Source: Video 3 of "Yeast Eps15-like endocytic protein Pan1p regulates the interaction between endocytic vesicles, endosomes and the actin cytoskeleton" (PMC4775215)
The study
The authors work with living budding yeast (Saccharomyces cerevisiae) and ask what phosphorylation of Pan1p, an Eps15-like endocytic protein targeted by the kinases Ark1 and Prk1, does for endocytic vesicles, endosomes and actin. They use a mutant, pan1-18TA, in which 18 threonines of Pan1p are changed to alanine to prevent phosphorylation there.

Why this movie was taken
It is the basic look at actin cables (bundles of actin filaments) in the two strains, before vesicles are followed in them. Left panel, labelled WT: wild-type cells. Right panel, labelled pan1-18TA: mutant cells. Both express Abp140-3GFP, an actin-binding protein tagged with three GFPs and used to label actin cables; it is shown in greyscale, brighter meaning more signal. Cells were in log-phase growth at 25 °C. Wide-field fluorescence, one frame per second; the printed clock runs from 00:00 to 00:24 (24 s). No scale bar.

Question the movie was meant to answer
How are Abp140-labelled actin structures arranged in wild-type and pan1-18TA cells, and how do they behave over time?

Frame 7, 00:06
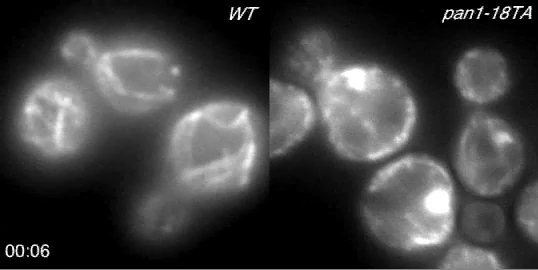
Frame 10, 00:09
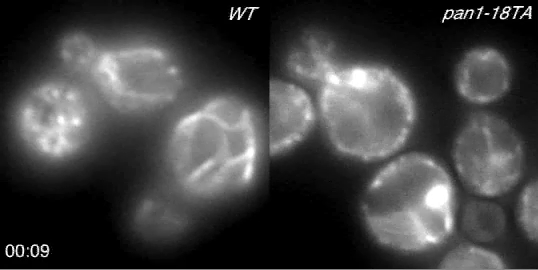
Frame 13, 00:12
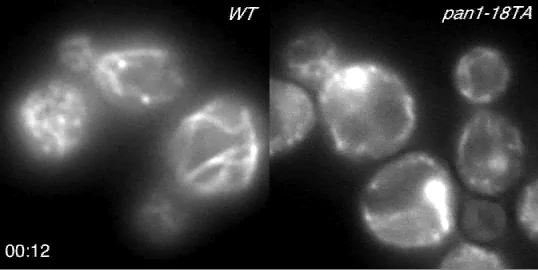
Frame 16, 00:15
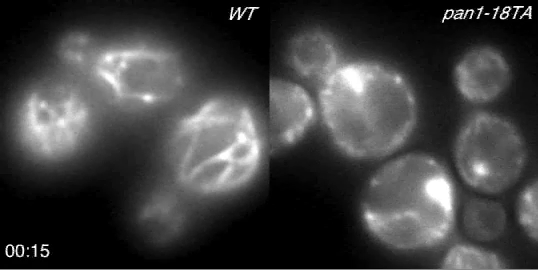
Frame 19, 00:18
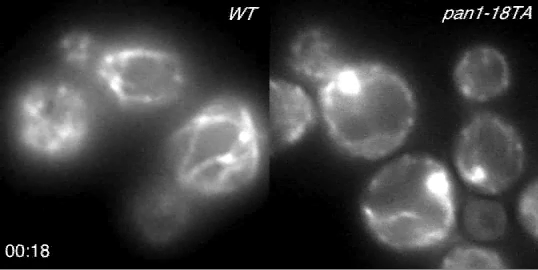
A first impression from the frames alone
A transient thick actin tail joins a mutant mass to the cortex while the mass creeps the other way. The gap between the mass and a cortical strand is bridged by about 00:10. A tapering tail is clear from 00:11 to 00:13, broadens to a wedge, then thins by 00:16 while the mass persists and sits farther from the tail's cortical end. The shape resembles a comet tail. It could be filaments nucleated by Pan1p/Arp2/3 at the mass, a formin cable captured and bundled there, or a strand tilting into focus. The creep began slightly before the tail was complete, which argues against simple pushing. The background does not describe a mass switching between compact and tailed forms.

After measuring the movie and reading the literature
Actin strand briefly joins a moving actin clump
In one mutant yeast cell a bright actin strand appears beside the cell edge, joins a large actin clump for about four seconds and fades from its outer end while the clump moves the other way, which fits an actin cable sticking to the clump better than a propelling comet tail, although one movie plane cannot settle it.

What cannot be decided comes first: the movie is one wide-field plane with one actin label and a saturated clump, so physical attachment and mechanism are untested.

Pan1p links endocytic vesicles to actin. When Ark1/Prk1 cannot phosphorylate it, actin, vesicles and early endosomes gather in clumps. In 1 of 3 mutant cells with a clump in Video 3, a thick strand bridges clump and cortex for about four seconds. It is real: its signal rises from 178 at frame 9 to 233 at frame 13 and is 174 at frame 15, above more than 99% of 1,098 control regions, at unchanged global focus.

In this cell the bright part lies by the cortex first, the gap to the clump fills next, and the outer end is lost first, leaving a wedge on the clump. The clump moves away from the strand. Its fastest steps, about 2.4 pixels per second, come at frames 8-10, before the thick tail; during and after it the clump moves at about 0.7-2.0. This does not look like a tail that grows from the clump and pushes. Two limits apply: a dim link is already present at frame 8, and the strand region brightens again after the clump stops, so speed follows the tail only weakly.

The second event goes partly against this reading. In Video 4 a one-frame actin spike leaves the clump without a matching Pan1-18TA extension, which suits a separate actin bundle. But it is brightest at its base, and the clump drifts sideways, with no net retreat along the spike. So the cortex-first order holds in 1 of 2 events, and motion away along the tail in 1 of 2.

A cable joining a sticky clump remains the best reading (about 60%). It relies on the published result that clump motion is reduced by SMIFH2 and not by CK-666, and on this clump moving at an ordinary clump speed, about 76 nm/s frame to frame if the scale bar is 2.5 micrometres. A strand tilting into focus is next (about 25%); a propulsive Arp2/3 tail is unlikely (about 8%).

The source paper prints this very cell with its tail in Figure 4-figure supplement 1A and concludes that clumps associate with cables. A later paper, PMC8628263, also describes cable aggregates in the clumps. What is left is the order of events in one cell. Fast, unsaturated z-stacks with a tropomyosin marker over many clumps would decide it.

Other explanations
(a) A strand tilts or swings into focus beside the mass without binding, about 25%. For: one plane, wide-field, sideways sweep, 1-2 s changes. Against: saturated neck at frames 11-13, wedge left on the mass, unchanged global focus, which does not rule out a local tilt.
(b) Arp2/3 comet tail that pushes the mass, about 8%. For: shape; motion away in Video 3; Video 4 spike is base-bright. Against: cortical part first and fastest motion before the tail in Video 3; no retreat along the spike in Video 4; published CK-666 insensitivity of clump speed. A faint link at frame 8 (208) means motion cannot be said to precede all contact.
(c) Part of the clump itself is drawn out, about 6%. For: core area 432 to 363 px over frames 8-10; the base-bright spike. Against: area falls through the whole movie and the Pan1 body stays round.
(d) Drift, focus jump or splice, below 1%.

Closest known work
Nearest: PMC4775215 (source, opened): prints the same cell with its tail and reports cable-associated clumps with formin-dependent motion. Left as new: only the frame-by-frame order in one event. PMC8628263 (opened as passages): pan1-18TA clumps contain aggregated cables in about 58.7% of cells, needing Pan1 and Ent1 actin-binding domains; no tail event in the passages read. Abstracts only: PMC9949000 (actin tails on WASP-coated bilayers), PMC2605553 (cable retrograde-flow model in fission yeast). Kaksonen 2003 (sla2-delta tails) and Huckaba 2004 (vesicles moving with cables) are known only as cited in the source.

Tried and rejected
Drift, focus jump, splice. Mass motion as a by-product of tail shape: rejected by tail-free edges and 12 threshold settings. My earlier idea that motion clearly starts before contact: narrowed, as a dim link is present at frame 8. My earlier idea that the mass stops as the strand fades: dropped, as the strand region brightens again at frames 20-21. Cortex-first order as a general rule: failed in Video 4. Automatic tracking of the two other Video 3 masses: unreliable. Upper mutant cell: wedge at frames 14-16, no join. Video 4 swelling at frames 34-40: coincides with an arriving Pan1 spot, a different event.

